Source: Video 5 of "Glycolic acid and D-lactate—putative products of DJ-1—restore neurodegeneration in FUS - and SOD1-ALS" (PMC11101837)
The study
The authors grow human spinal motor neurons from patient and healthy-donor iPS cells, and study axonal organelles and DNA damage responses in ALS and how compounds affect them.

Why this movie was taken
It belongs to a test of interfering with mitochondria in healthy control neurons. Neurons were matured for 21 days in microfluidic chambers, where axons grow from the cell-body side through 900 µm microchannels. Rows: Ctrl Mock; Ctrl + Oligo A (oligomycin A, complex V inhibitor); Ctrl + CCCP (uncoupler). Each drug (10 µM) was added only to the distal side, 4 h before imaging according to the legend and methods (one text passage says 24 h). Left column: distal channel end; right: proximal end. Each panel shows one microchannel with a bundle of typically 5–20 axons. Mitochondria are stained with JC-1, red/green overlay: red reports normal inner membrane potential, green deficient potential (labelled active/inactive). Printed clock 0.3 to 119.7 s; the file has 200 frames, about 0.6 s apart. Scale bar 10 µm.

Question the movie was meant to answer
What are the motility and membrane potential of axonal mitochondria at each channel end, with and without each drug?

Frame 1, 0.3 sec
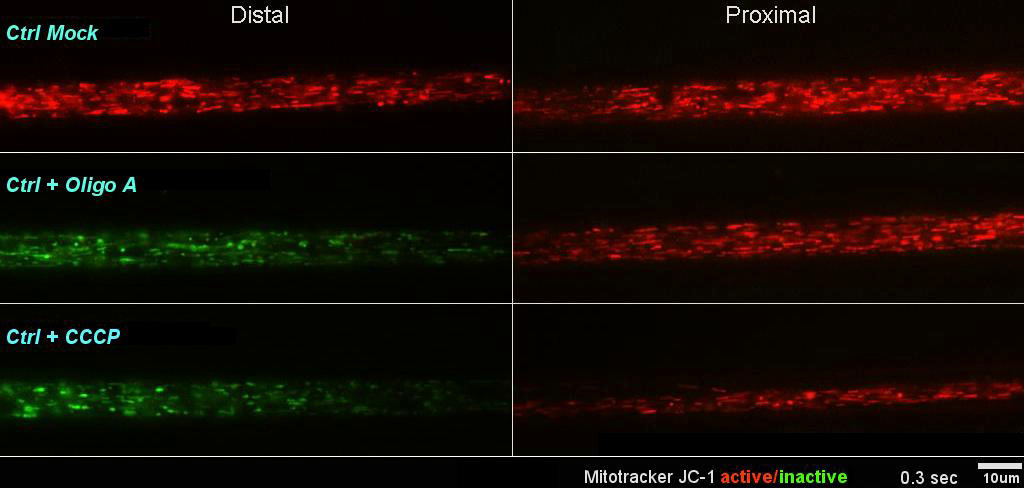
Motor axons can run far from their cell bodies, so mitochondria must supply ATP and buffer calcium locally. Kinesin normally carries them outward along microtubules and dynein carries them back, while many stay docked. Each mitochondrion's respiratory chain pumps protons out across its inner membrane, and complex V uses their return to make ATP. JC-1 forms aggregates where this potential is high and stays monomeric where it is low. The experiment asks whether a distal insult alters potential and transport there only, or along the whole axon.

At the start, the split is already complete, as expected hours after drug addition. Mock mitochondria show aggregate signal at both ends, many as rods aligned with the axons. With either drug, distal mitochondria show almost only the low-potential signal, while proximal ones remain polarized, so the damage has not spread along the channel. Distal mitochondria are somewhat rounder with CCCP, perhaps from fragmentation or swelling; with oligomycin they are about as elongated as in distal mock axons.

CCCP collapses the gradient directly by carrying protons across the membrane. Oligomycin is less obvious: blocking complex V usually preserves or raises potential acutely. It lowers potential, however, in neurons whose complex V runs in reverse to hold the gradient, as in embryonic hippocampal cultures [PMC3541538]; secondary or off-target damage is also possible. The thinner proximal CCCP bundle may simply contain fewer axons. Motility cannot be judged from one frame.

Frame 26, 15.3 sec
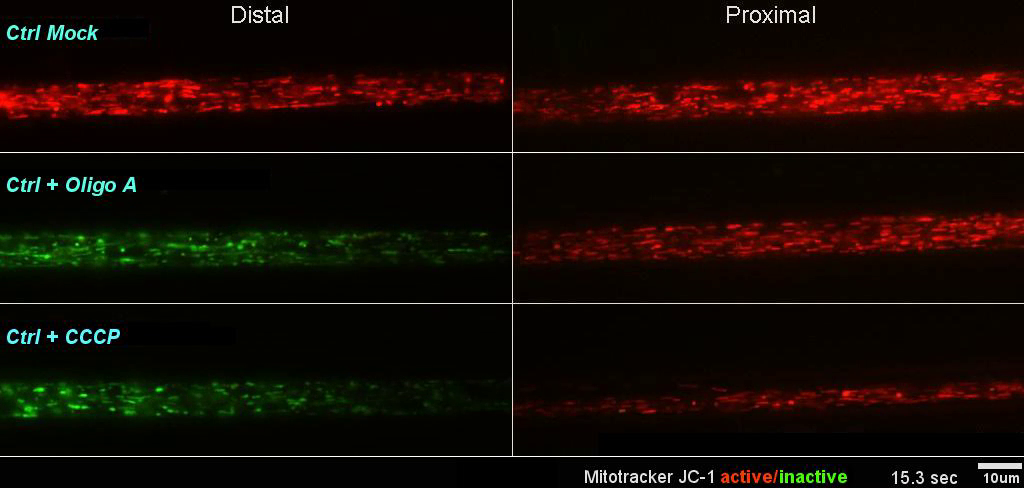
Transport now separates the same way potential does: polarized mitochondria travel, while depolarized ones are arrested. At the mock proximal end, individual mitochondria run both ways, one going about 20 µm at roughly 1.4 µm/s, probably outward, among many docked neighbours. At the mock distal end the movers are slower, a few tenths of a µm/s, and mostly creep the other way, probably toward the soma.

Proximal axons of both drug-treated cultures keep this two-way traffic. With oligomycin, a long polarized rod runs about 20 µm, probably outward, while a bright compact body leaves a standstill at about 7 s and covers about 12 µm toward the soma. With CCCP, a small body runs about 17 µm outward as a brighter one advances about 8 µm somaward. Working tracks and both motor types, kinesin and dynein, therefore probably survive there. In the distal drug-treated axons, dots and rods keep their positions.

Axonal mitochondria typically travel at a few tenths to about 1 µm/s in other neurons, so 15 s should reveal sustained runs. The distal arrest probably reflects local ATP shortage at the motors, calcium-dependent stopping through Miro, or PINK1/Parkin-driven removal of Miro; microtubule damage is also possible. JC-1 cannot distinguish these. No mitochondrial population visibly switches potential.

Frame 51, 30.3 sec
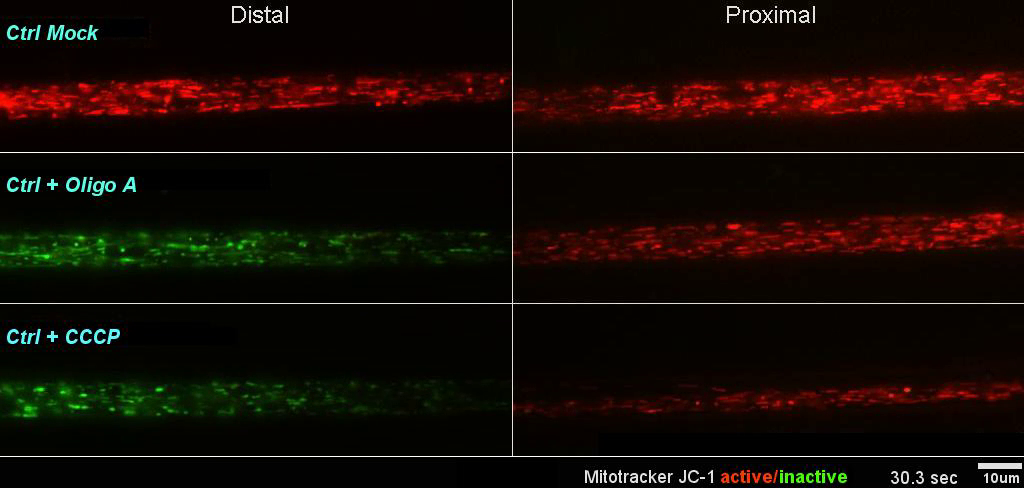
The proximal CCCP axons carry polarized mitochondria both ways. A bright, compact mitochondrion or small cluster covers about 14 µm in 15 s. It runs at roughly 1.2 µm/s for the first 8 s, slows as it passes a smaller dot, then continues. Sustained directed travel this fast fits a microtubule motor rather than diffusion. If the panels follow the channel layout, it heads toward the soma, so dynein is the likely motor; the slowing could reflect crowding or motor competition. Its JC-1 signal shows that it has not lost potential, so this is not visible removal of depolarized mitochondria. A smaller, fainter body goes the opposite way, about 22 µm at 1.4 µm/s, until it reaches the edge of the field, as expected of outward kinesin transport. The smaller dot only creeps about 2 µm.

The proximal oligomycin axons show the same two-way traffic: the long rod moves about another 19 µm outward while the bright compact body moves about 15 µm toward the soma. Distal drug-treated mitochondria again hold their positions and stay depolarized, so their arrest now spans 30 s and is unlikely to be a brief pause.

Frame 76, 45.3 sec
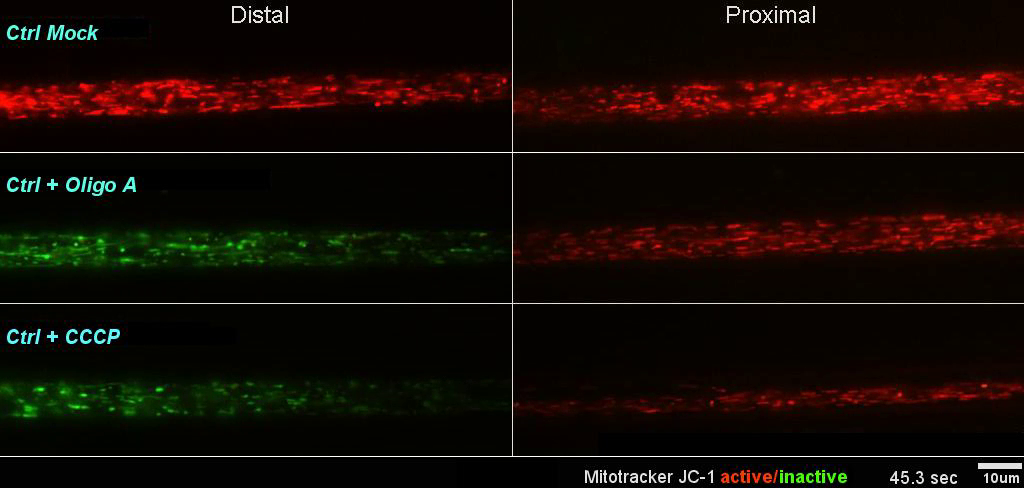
Long-range transport in the proximal CCCP-treated axons is processive. The compact polarized body travels about another 17 µm without an obvious stop, averaging roughly 1.2 µm/s. Its earlier slowing was therefore temporary, fitting a brief obstacle or motor competition better than failing energy supply. The smaller dot behind it now creeps about 2 µm in the same, probably somaward, direction, reversing its earlier drift. Such switching is expected when a mitochondrion carries both kinesin and dynein, although a weakly tethered one could also drift this way.

The proximal oligomycin axons run fast in both directions at once. The bright compact body covers about 21 µm toward the soma and the long rod about 21 µm outward, both near 1.4 µm/s; they pass each other at about 38 s without either one stopping. They may lie in different axons, or on separate tracks in one. A nearby dot stays put, as a docked mitochondrion would.

Distal drug-treated mitochondria remain depolarized and mostly fixed. The two somaward carriers remain polarized, so they offer no evidence that damaged distal mitochondria are being returned to the soma.

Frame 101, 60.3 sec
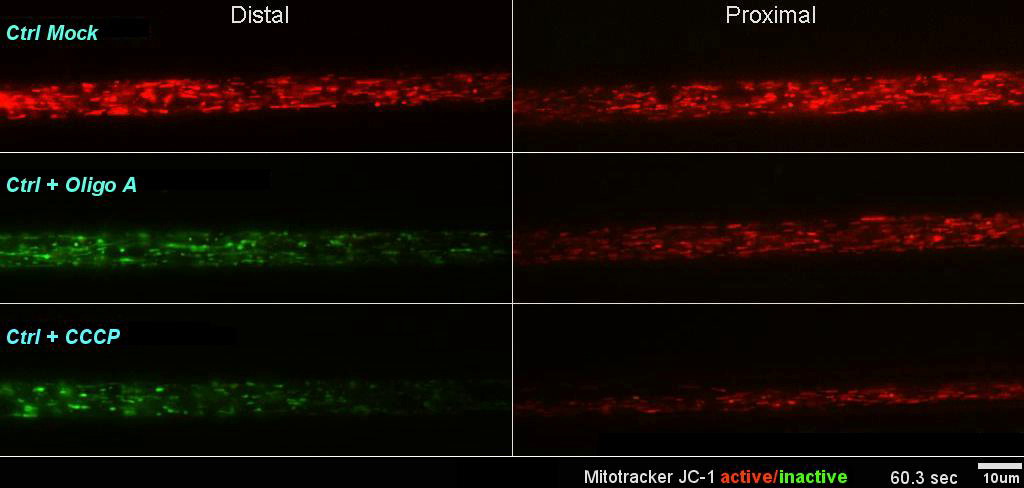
Outward transport in the proximal oligomycin axons includes both stops and starts. The long rod followed earlier halts at about 55 s, after more than 70 µm in all. A second long, polarized rod now travels about 13 µm, also probably away from the soma. It creeps at roughly 0.4 µm/s for 5 s, runs at about 1.2-1.4 µm/s, then slows again. This suggests kinesin becoming more engaged, or an obstruction clearing, although overlapping rods make its identity slightly uncertain. Outward traffic could bring healthy mitochondria toward the damaged segment, but whether this one arrives, or would stay polarized there, is not shown.

In the proximal CCCP axons, the bright carrier reaches the soma-side edge and leaves the field at about 53 s. Another compact body has meanwhile entered at about 45 s from the side facing the distal channel and covers about 27 µm toward the soma at 1.8 µm/s, while an elongated polarized body moves outward at about 1 µm/s. The smaller dot now stays within about 1 µm, so its earlier back-and-forth fits loose tethering better than motor-driven reversal.

Mock mitochondria still mix moving and docked organelles. Distal drug-treated mitochondria remain depolarized and mostly fixed after a minute, pointing to sustained local arrest.

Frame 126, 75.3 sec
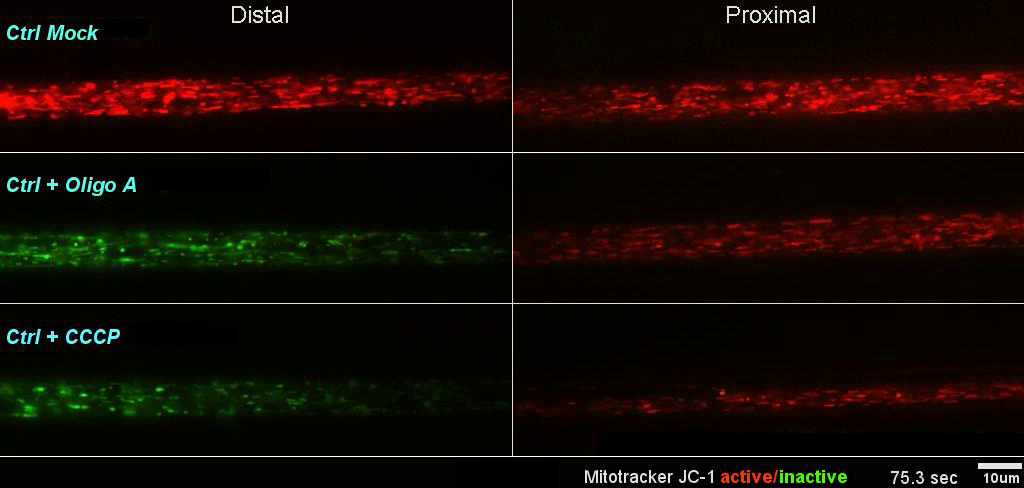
Outward transport in the proximal oligomycin axons runs in bouts. The second long polarized rod travels about another 12 µm, probably away from the soma. It starts near 1.4 µm/s, almost stops at about 65-67 s, then resumes in the same direction at roughly 0.7-1.2 µm/s. A pause without reversal suggests that its outward motor, probably kinesin, briefly disengaged or met an obstacle, and that local ATP still supports restarting.

In the proximal CCCP axons, the compact body that entered at about 45 s keeps moving, probably toward the soma, for another 20 µm, first near 1.6 µm/s and then near 1.1 µm/s, in keeping with dynein transport. It looks paler than its neighbours, but without the clear low-potential excess seen distally; compressed colour in a small moving object explains this well enough, so it is no evidence of a depolarized mitochondrion being returned. The elongated polarized body goes about 17 µm the other way at roughly 1.2 µm/s, so outward transport works there too.

Proximal oligomycin mitochondria dim without gaining low-potential signal, fitting bleaching better than depolarization. Distal drug-treated mitochondria remain depolarized and largely fixed.

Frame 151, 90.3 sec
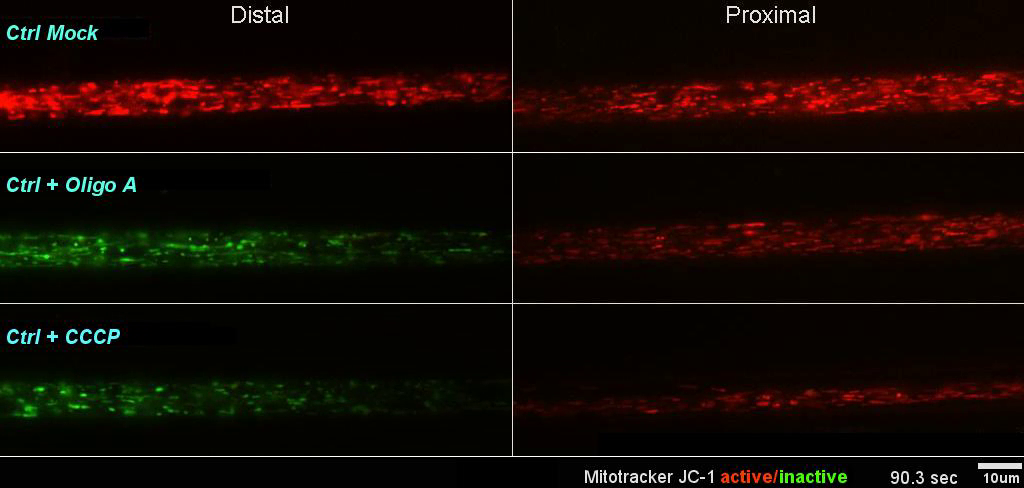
The proximal oligomycin axons keep moving a polarized mitochondrion outward over a long distance. The rod followed since about 45 s travels roughly another 15 µm, probably away from the soma. It starts near 1 µm/s, slows to about 0.5 µm/s around 80-83 s, then speeds up again without reversing. Its total is now about 40 µm in 45 s, which fits a kinesin-led carrier slowed by brief obstacles or motor disengagement.

At that average, it would cross a 900 µm channel in about 17 min, far less than the 4 h treatment. Since no polarized population appears distally, incoming mitochondria probably lose potential or stop on the way; neither is shown here. Stopping is realistic: in hippocampal axons only a minority of outgoing mitochondria reach the axon end [PMC4865487].

In the proximal CCCP axons, the fast compact body advances about another 15 µm toward the soma before crowding obscures it near 87 s. A mitochondrion that had been docked since about 55 s has set off at around 70 s and now covers about 13 µm in the same direction, so docked organelles there can still be mobilized. The elongated body continues about 15 µm outward, while a nearby bright dot stays docked. Distal drug-treated mitochondria remain depolarized and mostly fixed, and mock axons still mix moving and docked mitochondria.

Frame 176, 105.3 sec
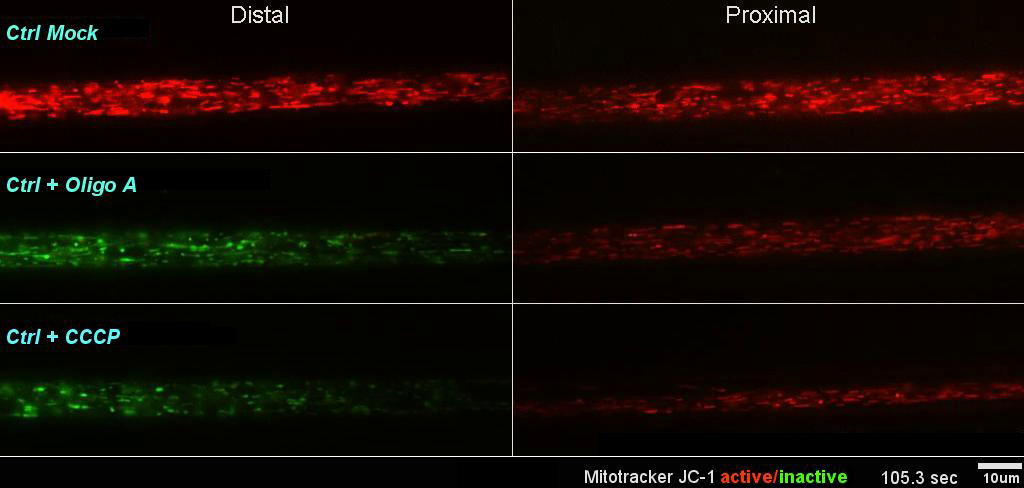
Kinesin-led outward transport continues in the proximal oligomycin axons. The long polarized rod moves roughly another 18 µm, probably away from the soma, bringing its run to about 58 µm in a minute. It travels near 1 µm/s, slows briefly around 95-97 s, then advances at about 1.3-1.5 µm/s without reversing. Its apparent length varies between about 5 and 7 µm and it first lies against a second short segment, so overlapping mitochondria are a simpler explanation than fusion or fission.

The rod also fades as it advances, but its neighbours dim too and no low-potential signal appears. Bleaching or a focus change therefore fits better than depolarization on the way out, although a small loss of potential cannot be excluded.

The proximal CCCP axons still show all three behaviours. The elongated body goes about another 12 µm outward, a compact one moving toward the soma comes to a halt at about 101 s, and a bright dot stays docked. Mock axons still mix moving and fixed mitochondria; at the distal mock end most of the runs are somaward. Distal drug-treated mitochondria show no recovery of potential or of sustained transport.

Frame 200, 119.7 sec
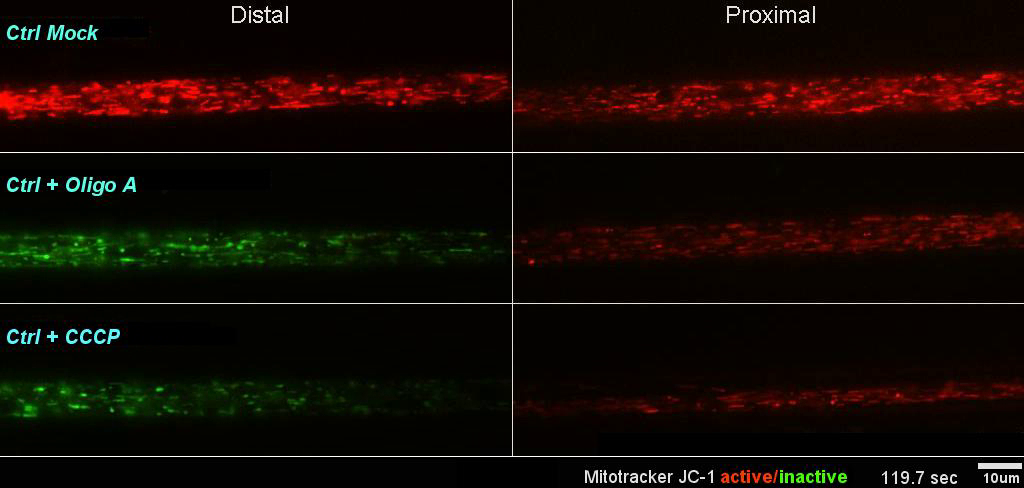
Transport in the proximal oligomycin axons still runs both ways at the end. The long rod followed since about 45 s continues roughly another 17 µm, probably outward, for a total of about 75 µm. It fades and crosses docked rods on the way, so its identity becomes a little less certain. A shorter elongated polarized body goes the same way, about 5 µm between 105 and 110 s, before blurring into the crowd. A compact polarized mitochondrion or cluster enters at about 117 s from the side facing the distal channel and covers roughly 3 µm in 2.4 s, probably somaward by dynein. Its strong aggregate signal shows normal potential, so it either set out from an unaffected stretch of axon or never lost potential; its origin is outside the field.

In the proximal CCCP axons, the elongated body also keeps moving outward, and the compact one that halted at about 101 s stays put for some 16 s before it starts to move again.

Distal drug-treated mitochondria remain depolarized and largely fixed, and mock axons keep their mixed traffic. Over two minutes, neither drug's distal damage is seen spreading or recovering. The lesion is local: distal axons lose both potential and motility, while proximal axons keep both. Whether low potential itself stops transport, through ATP shortage or Miro, remains untested here.

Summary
Mitochondria in motor axons supply ATP and buffer calcium locally; kinesin and dynein redistribute some while others stay docked. By 0.3 s, hours after drug addition, both distal treatments have already separated each culture into two states. Distal mitochondria show almost only low-potential JC-1 signal, and are somewhat rounder with CCCP, while proximal ones remain polarized. Through 119.7 s the distal mitochondria stay essentially fixed, without visible recovery, whereas mock mitochondria mix moving and docked organelles at both ends.

Proximal traffic persists in both directions under both drugs. With CCCP, a polarized body runs about 31 µm from 15 to 45 s, at up to 1.2 µm/s, probably somaward by dynein, while other bodies run outward, one for more than 40 µm. With oligomycin, a rod travels about 75 µm outward from about 45 s to the end, pausing without reversing, as a kinesin-led carrier might, and a compact body runs about 80 µm toward the soma between 7 and 60 s. Proximal axons therefore retain working motors and tracks. Distal arrest could follow ATP shortage, Miro regulation or microtubule damage; this movie cannot choose. In the paper's companion Lysotracker movie (Video 6), distal lysosomes are largely still under both drugs too, while mock ones travel, so a stop acting only on mitochondria, such as Miro loss, is probably not the whole cause.

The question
The movie answers potential clearly, as a JC-1 readout, and motility in these channels. Mock mitochondria are polarized with mixed motility at both ends: proximal runs go both ways, distal runs mostly toward the soma. Oligomycin and CCCP each leave distal mitochondria depolarized and stationary, while proximal ones remain polarized and include fast movers in both directions with either drug, at roughly 1-1.8 µm/s. The 0.3, 60.3 and 119.7 s frames show the stable split in potential; the runs between 0.3 and 119.7 s support the motility difference. Crowding prevents reliable moving fractions or full speed distributions, direction depends on the assumed channel layout, and one channel per condition cannot show reproducibility or when the effect began. The somaward bias of distal mock runs is absent from the control channel of the paper's Video 1, so it may belong to this channel alone.

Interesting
1. Distal oligomycin mitochondria lose JC-1 aggregate signal, although complex V block often preserves potential acutely, as in axons imaged within minutes [PMC5813116]. If complex V had been running in reverse to hold the gradient, oligomycin would lower potential, as in embryonic hippocampal neurons [PMC3541538]; respiratory failure, permeability-pore opening or off-target damage are alternatives. The signal difference is clear; its cause is unknown. Early TMRM time courses, respirometry and pore inhibitors would test it.

2. Polarized mitochondria move outward, yet no polarized population appears distally. They may depolarize on arrival, stop at a boundary inside the channel, or simply dock on the way, since in hippocampal axons only a minority of outgoing mitochondria reach the end [PMC4865487]. I am confident of the traffic, less of the fate, since the middle is unseen. Photoactivating proximal mitochondria and imaging the whole channel with TMRM would show it.

3. Proximal aggregate signal dims by about 42% with oligomycin and 28% with CCCP, against 13% in mock, without low-potential signal rising. Bleaching or focus drift is likeliest; a slight loss of potential upstream of the lesion is possible. My confidence is low. Raw ratiometric intensities, shutter-matched controls and replicate channels would separate these.

